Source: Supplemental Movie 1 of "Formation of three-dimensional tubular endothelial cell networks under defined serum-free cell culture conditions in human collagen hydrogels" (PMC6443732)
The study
The authors mix human umbilical vein endothelial cells (HUVECs) with human adipose tissue derived stromal cells (hASCs, 1:1.75) in collagen-based hydrogels cast on decellularized pig intestinal submucosa, and compare how the endothelial cells behave in different culture media and matrices.

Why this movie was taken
To follow the endothelial cells over days in one condition, a Matrigel/rat tail collagen I hydrogel in serum-free medium containing VEGF-A and FGF-2 (label "Serumfree medium"). Green is GFP, carried only by the HUVECs (lentiviral eGFP); the hASCs are present but unlabelled, so dark areas are not necessarily empty. Single panel, Lumascope fluorescence microscope. The printed clock runs from 24:00 h to 192:00 h, apparently hours after the construct was made. Images were captured every 20 min; about half the file's frames seem to be duplicates, so distinct frames may be about 40 min apart. Medium was exchanged every 3 days, which causes jumps in the image. Printed scale bar 100 µm (the supplement text says 200 µm).

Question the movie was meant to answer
How does the arrangement of the endothelial cells change over time in serum-free medium, if at all, and how do the cells move?

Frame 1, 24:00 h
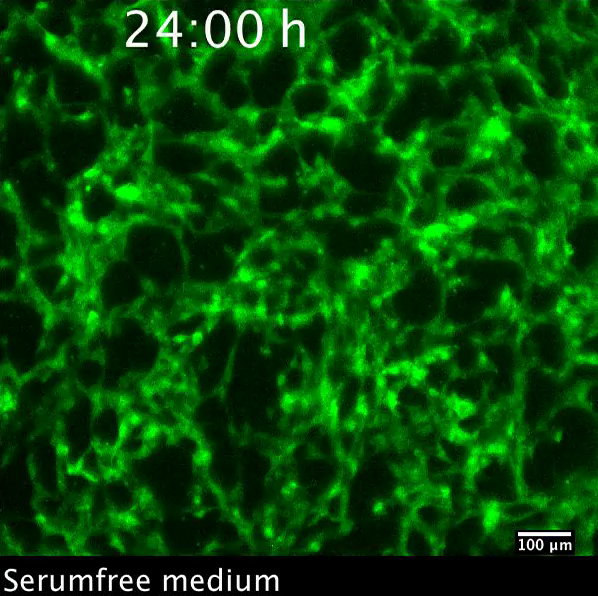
Endothelial cells here already lie in a crowded, mesh-like arrangement one day after the construct was made, though much of it is still broad patches of unresolved cells and not slim cords. The GFP-carrying HUVECs form bands ranging from strands about one cell wide to broad patches, which meet at brighter clumps and border rounded GFP-free spaces, many roughly 75-100 µm across by the printed bar (twice that if the supplement's 200 µm is right). Only about 16 of these spaces are fully enclosed by resolvable cords, although noise and blur in this frame hide some. The bright clumps probably hold several stacked or rounded cells, though uneven eGFP expression would look similar. The spaces are not lumens on this evidence; they may hold gel and the unlabelled hASCs, which outnumber the HUVECs.

In a closely similar HUVEC-hASC gel of Matrigel and rat tail collagen in serum-free medium, the first signs of assembly were reported at day 2 and a stable network later (PMC7559300), so this may be an early, unfinished stage. HUVECs in such gels are thought to adhere through integrins, pull on the matrix, elongate and join through VE-cadherin. VEGF-A and FGF-2 should support survival and migration, and stromal cells may supply further factors and steady the cords.

An early mesh can go on closing and maturing, coarsen as thin strands break and cells gather into nodes, or regress. A single frame shows neither movement nor whether the cords are hollow.

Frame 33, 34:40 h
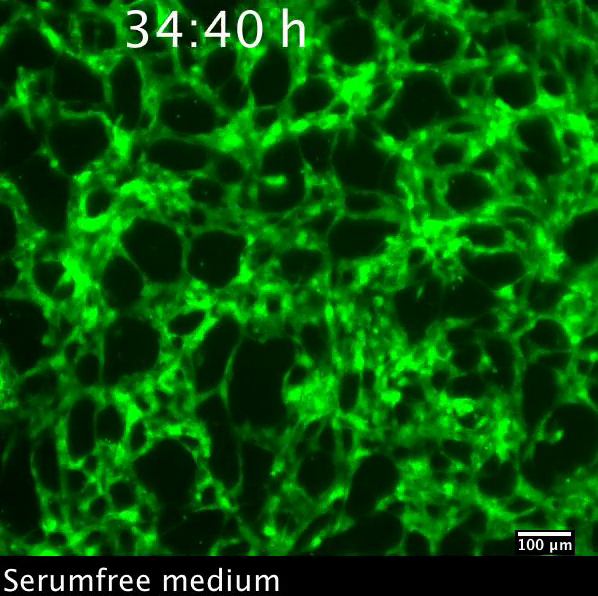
The endothelial cells are building on the mesh they already had, drawing loose cells into smoother cords within the same layout. Many of the same GFP-free spaces stay in place over nearly eleven hours, but their borders become cleaner, and the number fully enclosed by resolvable cords about doubles, from roughly 16 to 35. This fits cells tightening their junctions and pulling on one another and on the gel, so that gaps in the walls close and tension rounds each space. Better focus, less noise and brighter GFP could account for part of this.

They do not account for local rearrangements. Beside the large lower-central space, HUVECs gather into a compact clump, mostly by about 29 h. To its upper right, the thin strand separating two spaces is lost around 31 h and the spaces merge, while the node above them spreads into a star of short branches. Such strands probably detach or retract under tension, though a shift in depth is possible. Movement so far looks local and connected, with no clear long-range travel by single cells. Hollow cords remain unproven.

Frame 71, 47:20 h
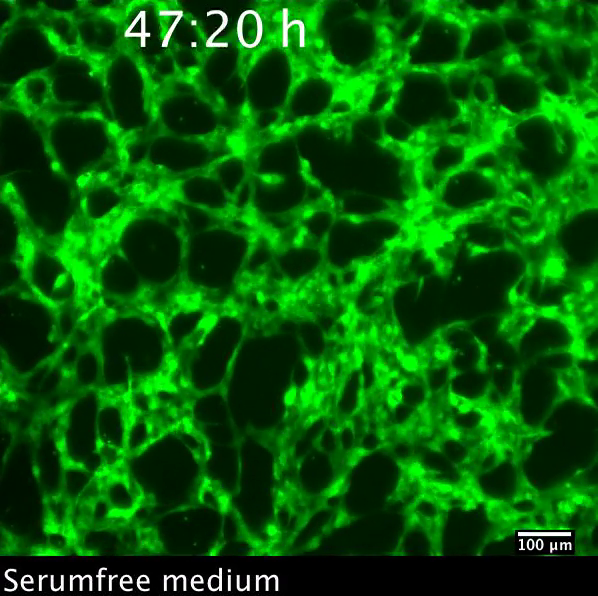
The endothelial network is coarsening locally: thin links fail and the HUVECs they carried end up in thicker cords and nodes. Below the star-shaped node, the fine strand crossing the GFP-free area is lost between about 36 and 39 h, leaving one broad space. The node's short branches then draw in and fill, giving a dense clump by about 43-45 h. Near the top centre, another thin divider goes within about an hour and a half, between 38:40 and 40:00 h. Its remnant hangs as a short stub from the upper margin of the merged space and is then drawn into that margin. A separate bright HUVEC projecting from the left-hand margin was there throughout and is not a remnant of this link.

This order fits contractile cords pulling on their weakest links, probably through actomyosin and VE-cadherin junctions, with freed cells recoiling into their neighbours. Local cell death could also remove strands.

Gathering is not one-way: the clump beside the large lower-central space has loosened into separate and elongated cells, so it was not a stable node. Most other spaces keep their positions, and many have smoother rims, so HUVECs mainly shift along or within existing cords. Overall regression is not evident.

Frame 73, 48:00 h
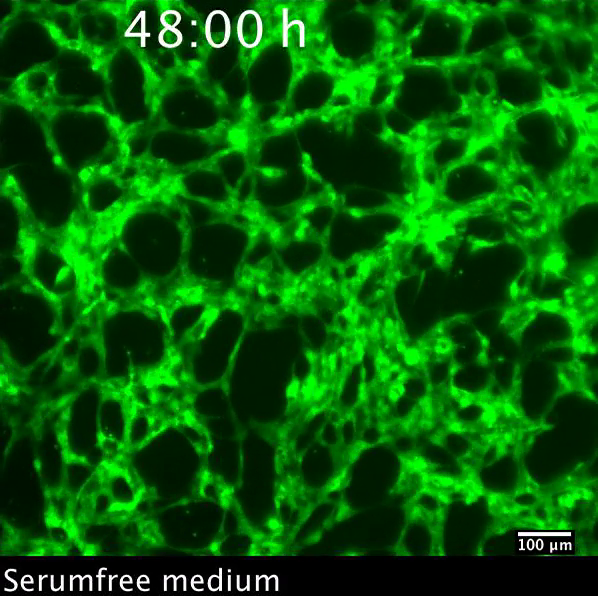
The endothelial network essentially holds its arrangement over these 40 minutes. The dense node keeps its outline, the bright HUVEC projecting from the left margin of the upper space stays in place, and the one-cell-wide cords beside the large lower-central space remain intact. All cords and GFP-free spaces jump together by about 12 µm between 47:20 and 47:40 h and then stop. This is a rigid shift of the gel or stage and should not be counted as HUVEC migration; once it is allowed for, the pattern is almost unchanged.

This lull shows that the coarsening is slow and patchy: strands are lost here and there over hours, while most junctions hold from one frame to the next. Even a hair-thin process, running from the elongated cells left of the broad upper space to its upper margin, persists. The HUVECs are probably near a short-term balance between actomyosin pull and their hold on neighbours and matrix, with a strand giving way only when its adhesions weaken. Forty minutes is also too short to reveal slow crawling inside the crowded cords.

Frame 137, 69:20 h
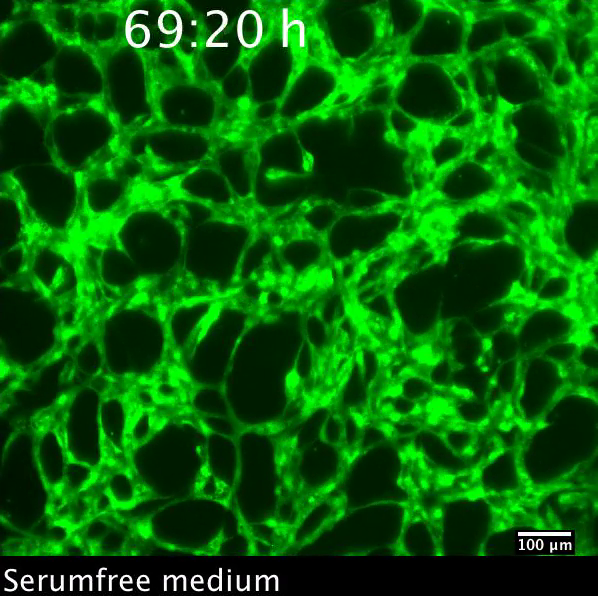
The endothelial network keeps its layout over these 21 hours while cells inside the crowded bands straighten into cords and more spaces become fully enclosed, from about 41 to 56. Left of the large right-central space, the cobbled HUVECs of the earlier patch become longer and more parallel, with GFP-free slits opening between them. By about 59 h a tapered cell separates from the patch beside the lower-central space but stays attached by its long process. This fits cells aligning with tensed matrix and condensing; brighter GFP may add to it.

Cells at the right-central space's upper-left margin withdraw fine protrusions, and this rim is smooth by about 59 h. A thin spike later enters from its lower margin, so some cells still probe.

In the broad upper space, the divider's two lower attachments go in turn, one by about 55 h and the other by about 62 h, leaving its cell hanging from the hair-thin process. The neighbouring bright HUVEC then parts from its own margin at about 65 h and sends a process toward the hanging cell, reaching it at about 66-68 h. This may be a new contact, or only an overlap at different depths. Single cells can therefore leave the mesh and probe locally while it goes on closing.

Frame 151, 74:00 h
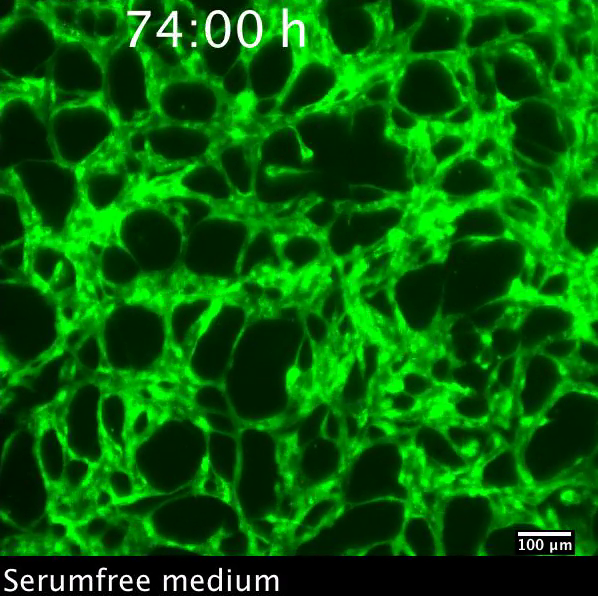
The endothelial network keeps its layout, while cells at its edges continue to test the gaps. The spike seen earlier on the lower margin of the right-central space now continues as a very faint line to the notch in the upper margin, visible from about 71:40 h. This is probably a HUVEC process lengthening across the gap, perhaps guided by a tensed matrix fibre.

The possible contact in the broad upper space did not hold: from about 70 h the hanging cell draws up toward its anchorage by some 20 µm and becomes more compact, and its thread thickens. The neighbouring HUVEC, still parted from its margin, keeps its long process pointing beneath it, and a clear gap opens. Tension in the remaining attachment probably pulls the hanging cell back.

Some clumps, such as the one near the upper left edge, slim into smoother cords. A shift of the whole view by about 4 µm at 72:40 h is not migration, and nothing in these hours suggests cell damage.

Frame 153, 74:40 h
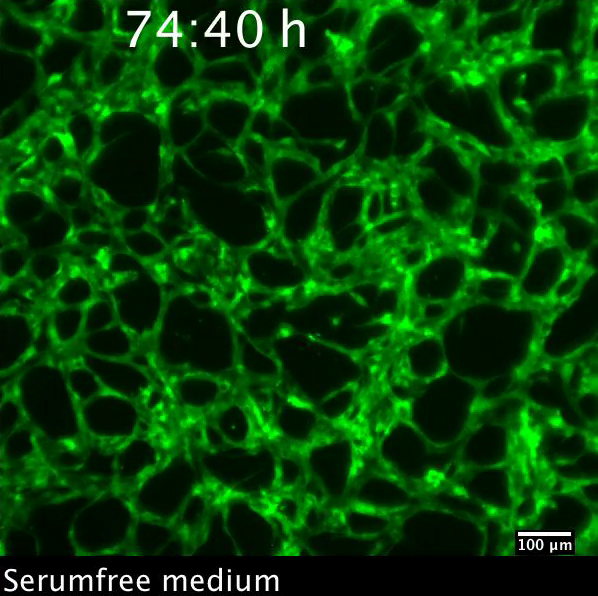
The endothelial cells did not rebuild their network here: by 74:20 h every cord and space differs at once, far faster than HUVECs can crawl or remodel junctions. No landmark followed so far can be recognised, so the view has most likely moved to another part of the construct, probably at a medium exchange. The weaker GFP, about a third lower, likewise cannot be read as cell loss or lower expression.

The new area still informs, as a neighbouring sample of the same culture. HUVECs here also form a continuous mesh of crowded bands and one-cell-wide strands around rounded spaces, about 54 of them fully enclosed, so this organisation is not peculiar to the first area. A few processes end blindly within spaces, such as one above the centre, and could be either retracting or probing. From 74:20 to 74:40 h the cells essentially hold position, with no immediate collapse.

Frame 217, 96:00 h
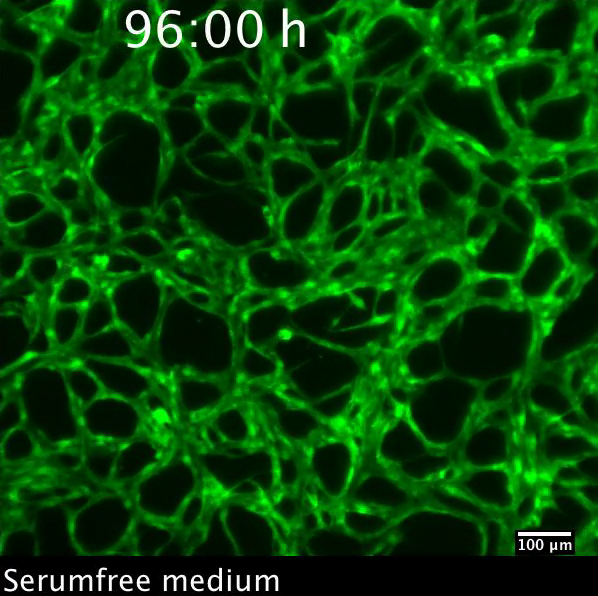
The endothelial cells keep this second area's layout for 21 hours while the mesh closes: fully enclosed spaces rise from about 54 to 89 as crowded bands condense into cords and gaps in thin walls fill. HUVECs in the bright clump at lower right spread out of a compact mass into long parallel cells, mostly after about 85 h, and many other cords become smoother. Alignment along tensed matrix is the likely cause; sharpness does not improve over these hours, so focus is an unlikely one.

Links can thin without failing. The wall between the large right-hand space and its small neighbour shrinks to a hair-thin thread within about three hours, by 77 h, as a bright cell at its lower end draws back toward the adjoining band. The thread still holds at 96 h, so the spaces have not merged.

Just right of centre, a HUVEC lengthens a fine process from about 50 to 110 µm, mostly between 83 and 90 h, toward a small isolated bright body. That body meanwhile gains a thread toward the cell above it. In the same gap an older oblique process draws near a rounded bright cell at the left-hand margin. Contact is unproven for each. The blind process above the centre merely persists. Long-range migration remains absent.

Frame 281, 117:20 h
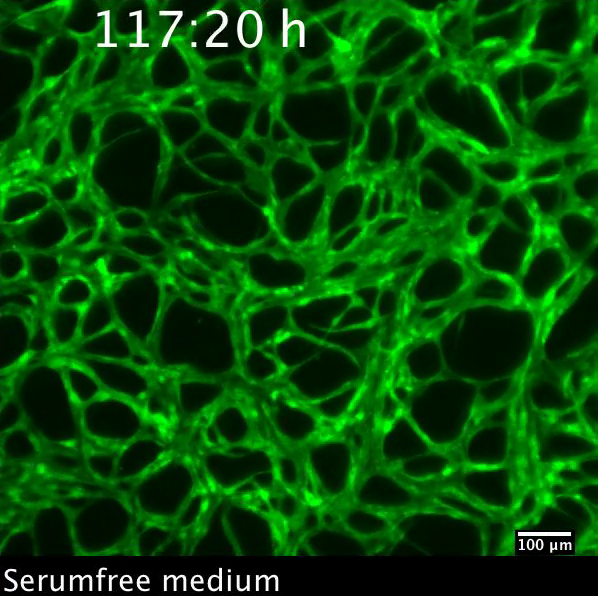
The endothelial network is now gaining links as well as keeping old ones, while its overall layout holds; fully enclosed spaces rise further, to about 96. Just right of centre, the rounded bright HUVEC, or tight cluster, at the left-hand margin of the gap proves able to spread: by about 102 h it has changed from a ball into an elongated form, and by about 107 h it joins the old oblique process to the cells on its own side. This bridge then persists for ten hours, unlike the failed contact in the first area. The process probably offered a track and an adhesion partner; VE-cadherin junctions could secure the link, but are not visible here. In the same gap the small bright body's thread to the cell above becomes firmer, and a thin process from the lower-left margin lengthens toward it without yet clearly meeting it.

In the broad space left of centre, slender processes now line the upper margin, faint from about 98-101 h and clear after about 107 h, so the space closes into a rounder outline. The thread beside the large right-hand space not only holds but brightens about twofold, far more than the field, so cell material is probably being added to it.

Crowded bands, especially at lower centre and lower right, continue to align into parallel cells. Coarsening is therefore not the only trend: the mesh is still closing, without visible regression or long-range migration.

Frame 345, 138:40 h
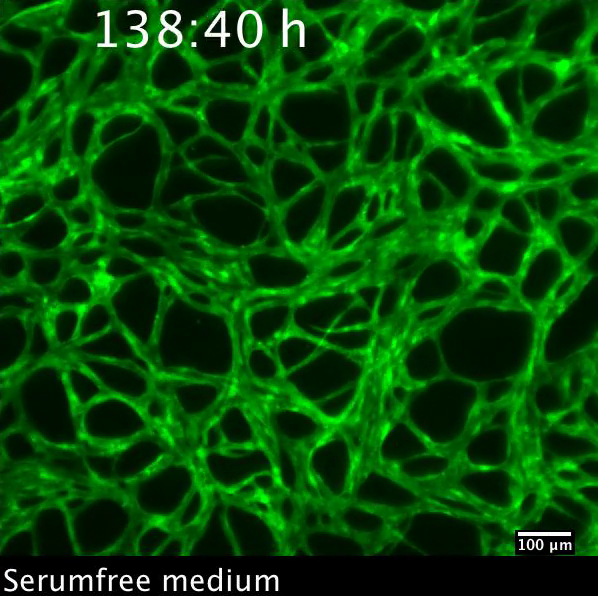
The endothelial cells still hold their layout over these 21 hours while the mesh adds its last links and cells shift along its cords; fully enclosed spaces level off at about 105-110. In the space just right of and below the centre, the process from the lower-left margin meets the thread descending from the upper margin by about 122 h, making a straight strand that thickens for the rest of the interval. It crosses the earlier bridge, which persists; whether the two join or overlap at different depths is unclear. In the space left of the upper centre, a curved process also reaches both margins, at about 124-130 h. Probing cells probably find a neighbour or matrix hold, then tension straightens the link.

Clumps remain exchangeable. At lower left one opens into elongated cells, while another builds beside a small ring-like space, which narrows. On the lower margin of the large upper-right space, the bright end of a HUVEC draws back some 30-40 µm, roughly 2 µm/h, through retraction or slow crawling within its band. The thin divider beside the large right-hand space continues to brighten until about 130 h, and general regression is still absent on day six.

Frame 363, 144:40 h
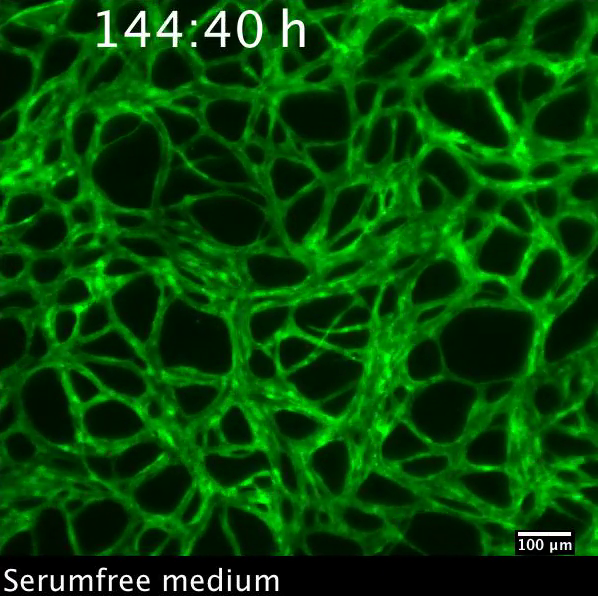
The endothelial cells keep their mesh and its recent links over these six hours, while cells redistribute within the cords. Both crossing strands in the space right of and below the centre persist, as does the thin divider beside the large right-hand space, so these holds outlast several hours of tension. Their crossing still does not show whether they are joined.

The clump beside the small ring-like space loosens, mostly after about 142 h, and its cells draw out into a bar along the adjoining cord. At upper right, another compact bright body flattens into its band, while GFP gathers where the thick oblique cord meets the band below. HUVECs probably slide past one another without releasing all their junctions, though cell spreading or overlap could shift brightness similarly.

In the broad space left of centre, the curved process thins to a thread, perhaps stretching or withdrawing; focus may contribute. No failed link, regression or long-range migration is clear.

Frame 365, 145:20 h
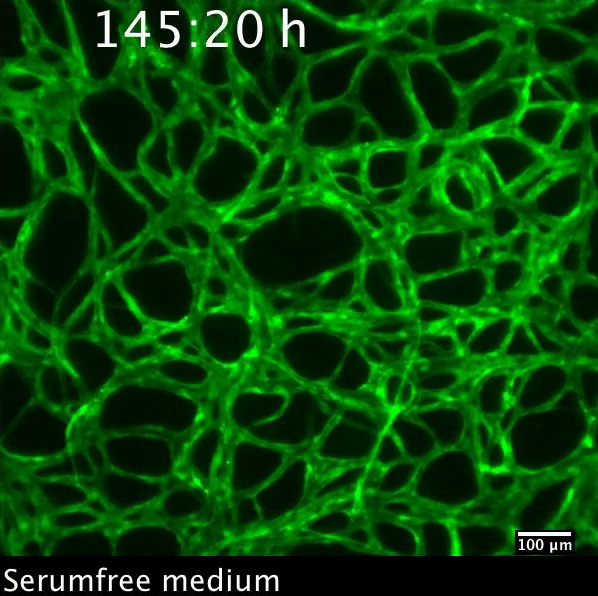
The endothelial cells did not rearrange on this scale in 20 minutes. Every cord and space differs at once by 145:00 h, and no landmark of the second area can be recognised, so this is most likely a third part of the construct, seen after another medium exchange about 70 h after the last jump. The fate of the crossing strands and the thread-thin divider is therefore unknown.

As a day-six sample, this area strengthens the case that a connected mesh is the culture's general state. Here too, HUVECs line smooth, rounded spaces with slim cords and bands of parallel cells, as expected of tensed, aligned cells. Several HUVECs curve in nested arcs around a small space at upper right, perhaps wrapping a matrix pore or unlabelled hASCs; this does not prove a lumen. A long, straight strand from the bright node below and right of centre passes across other cords, suggesting stacked layers. At lower centre a process hooks into a space. From 145:00 to 145:20 h these features hold, with no immediate retraction.

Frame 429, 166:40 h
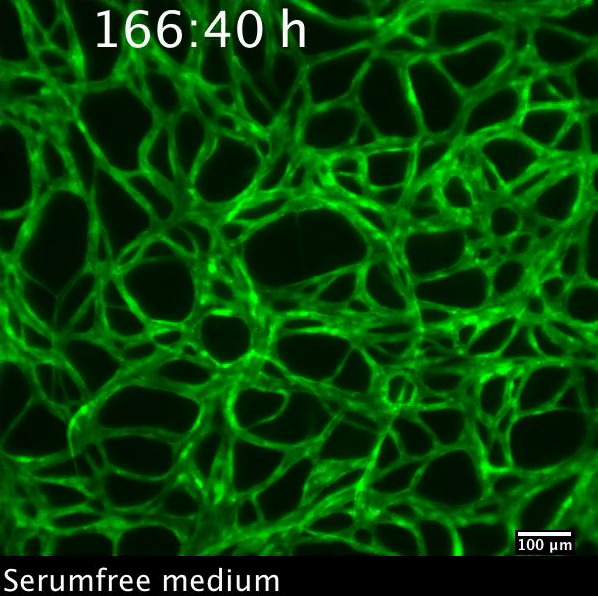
The endothelial cells hold this third area's layout for 21 hours while reworking its crowded junctions, as they did in the earlier areas. At the small upper-right space, the HUVECs' nested arcs stay conspicuous until about 152 h, then loosen and merge into neighbouring cords as the space narrows. They were therefore rearranging neighbours rather than a fixed sleeve around a vessel.

To the left of this space, cells in a broad band condense into a straight, slim cord by about 160 h. Below it, compact bright cells open into a lattice of tiny gaps and fine struts, clearest after 163 h. Cells probably slide and realign under tension while keeping some junctions, though sharper focus may exaggerate both changes.

The bright node below and right of centre fades from about 156 h and a small ring-like space beside it becomes clearer, yet its straight strand persists. The hooked process also remains. Maintenance with local remodelling, without visible regression, now extends to nearly day seven; lumens remain unproven.

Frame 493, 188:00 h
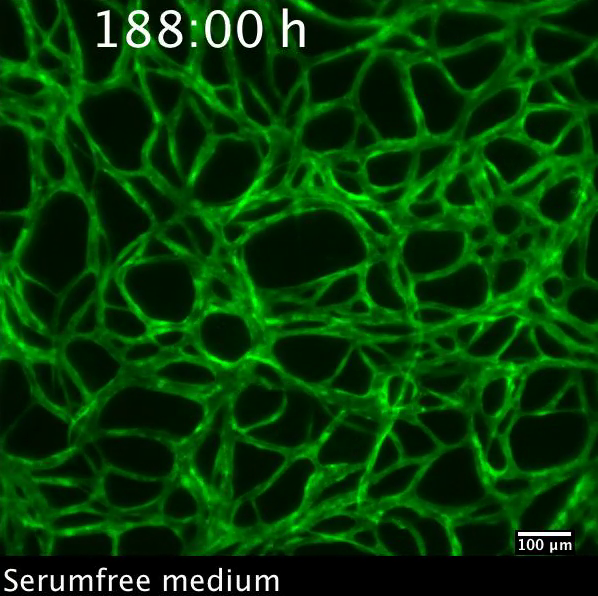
The endothelial cells keep this third area's layout through day seven and into day eight, while crowded groups continue to straighten and open. The number of fully enclosed spaces stays near 105, so connections are maintained, although GFP falls by about 12%, through bleaching, lower expression or thinner cords. At the small upper-right space, HUVECs that formed a bright, rounded rim at 166 h pull into straighter struts. The space is angular by about 177 h, when a small new gap also appears at its lower left and then persists. These cells are probably realigning between tensed attachment points, which further weakens the idea that they form a fixed sleeve.

The neighbouring lattice of tiny gaps survives for 21 hours, so its struts are a lasting arrangement. At lower centre, a broad, web-like patch condenses into a narrower cord. At lower right, the squared end of a narrow space rounds off by about 184 h, as expected of tension along a continuous rim.

The straight strand persists. The hooked process changes its hold: its upper anchorage dims at about 176-178 h, while its tip on the facing cord thickens and the bright cell body lies nearer that side by 185-188 h, so this HUVEC may be passing from one margin to the other. At the far-right margin a rounded, bleb-like protrusion appears at about 186 h and turns speckled by 188 h, which could mark a stressed or dying cell. No general regression or long-range migration is evident.

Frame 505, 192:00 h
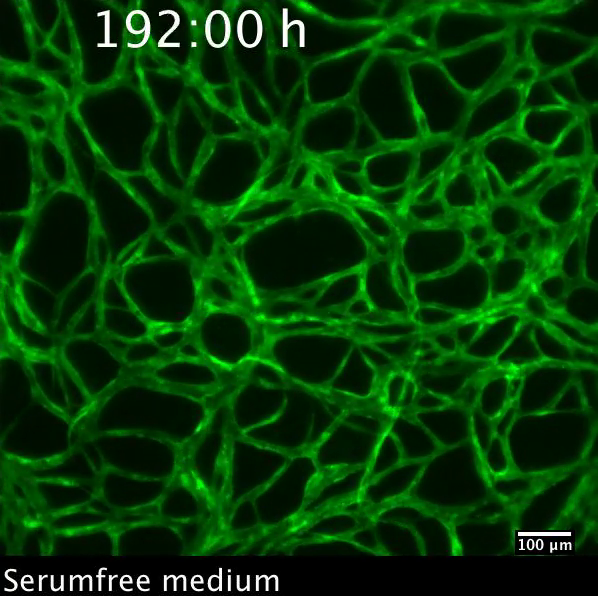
The endothelial cells end the movie with their mesh intact on day eight, and only small adjustments occur in these four hours. Beside the lattice of tiny gaps, which persists, HUVECs keep shifting within the thick right-hand band, and the small round space at its edge becomes more angular, as expected if neighbouring cells change where they pull. At lower right, the narrow space pinches in its middle and its rounded end changes shape again, so rounding there was not a settled state. The straight strand holds, and the hooked process keeps its brightest part and firmest attachment on the facing cord. The speckled protrusion at the far-right margin breaks up and is gone by about 189 h, leaving the rim continuous; a shed or withdrawn bleb from one cell fits, and any cell death there cost the mesh no link.

Across three areas, each followed for about two to three days, HUVECs kept a connected network while sliding, aligning, and losing or adding single links. The mesh went on closing its loops in the first two areas and then held them in the third. GFP in this last area fell by about 20% since 145 h, equally in every quarter of the view, with the loop count unchanged; this argues against regression, but bleaching and thinning of the cords cannot be told apart. Junctional and matrix adhesion probably balance contractility, perhaps helped by VEGF-A, FGF-2 and the unseen hASCs. Without a comparison condition or depth sections, neither their contribution nor lumens can be shown.

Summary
HUVECs in this culture lie in a crowded mesh by 24 h, go on closing it until about day five, and then keep it through 192 h, probably by balancing actomyosin pull against adhesion to neighbours and matrix. From 24 to 74 h, crowded cells in the first area condense and align into smoother cords around lasting GFP-free spaces, and the spaces fully enclosed by resolvable cords rise from about 16 to 60, though poor early focus exaggerates the first part. Some thin links fail there (about 31-40 h and 55-62 h), and many of their cells join cords or nodes.

A second area (about 74:20-144:40 h) repeats this condensation and gains links: enclosed spaces rise from about 54 to 105-110 and level off after about 121 h, while the image gets no sharper. A balled HUVEC spreads by 102 h and is bridged to its neighbours by 107 h, and a further strand crosses that gap by about 122 h. A third area (145-192 h) holds its layout and loop number (about 105-110) while the nested arcs at upper right loosen and crowded groups open into struts. GFP falls there by about 20% evenly across the view, so bleaching or thinning is likelier than loss of the network.

The changes of area and focus mean that only the within-area trends are secure. A similar gel in serum-free medium also began network formation at day 2 and stayed stable for 14 days (PMC7559300). VEGF-A, FGF-2 and the unlabelled hASCs may support this upkeep; the movie does not test them.

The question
The HUVECs' overall layout is largely maintained from the first day, while cords slim, walls close and details keep changing; connectivity rises until about day five and is then stable. Cells move mainly as connected groups, sliding, aligning and condensing within cords; single cells retract, spread, cross a gap or probe locally, and no clear long-range migration was seen. Frames at 24:00 and 69:20 h show condensation within a kept layout, those from 96:00 to 138:40 h show bridging, and 145:20 and 192:00 h show the same large spaces and cords persisting.

The movie answers the question partly: maintenance within each area is clear, but the view changes near 74 and 145 h prevent following one network for the whole period. Individual paths inside crowded bands, lumens and any specific effect of serum-free medium remain unresolved.

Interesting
1. Clumps dissolve and re-form while the mesh stays put (34-47 h, 120-144 h). Nodes may be temporary traffic points, with cells exchanging neighbours without releasing every junction. I am moderately sure, since focus and overlap can mimic this. Mosaic nuclear labels with VE-cadherin imaging in 3D would test it, as would blocking VE-cadherin or myosin.

2. Some hair-thin links last for days and are then reinforced, while others fail within hours. The second area's divider thinned by 77 h, stayed a thread until about 104 h, then brightened two- to threefold by 130 h and held to at least 144 h. Matrix fibres or hASCs might hold such a thread until HUVECs move along it. Its persistence and recovery are fairly certain, the cause a guess. Labelled hASCs, collagen reflection imaging and laser cutting of strands would help.

3. GFP-free spaces keep their positions and often round off, yet the nested arcs around one space came apart. The spaces may be tension-shaped gaps holding gel or hASCs, and not lumens. I am fairly confident of the shape changes but unsure of the contents. Confocal sections with hASC, apical podocalyxin and collagen IV labels, plus a tracer, would distinguish these.

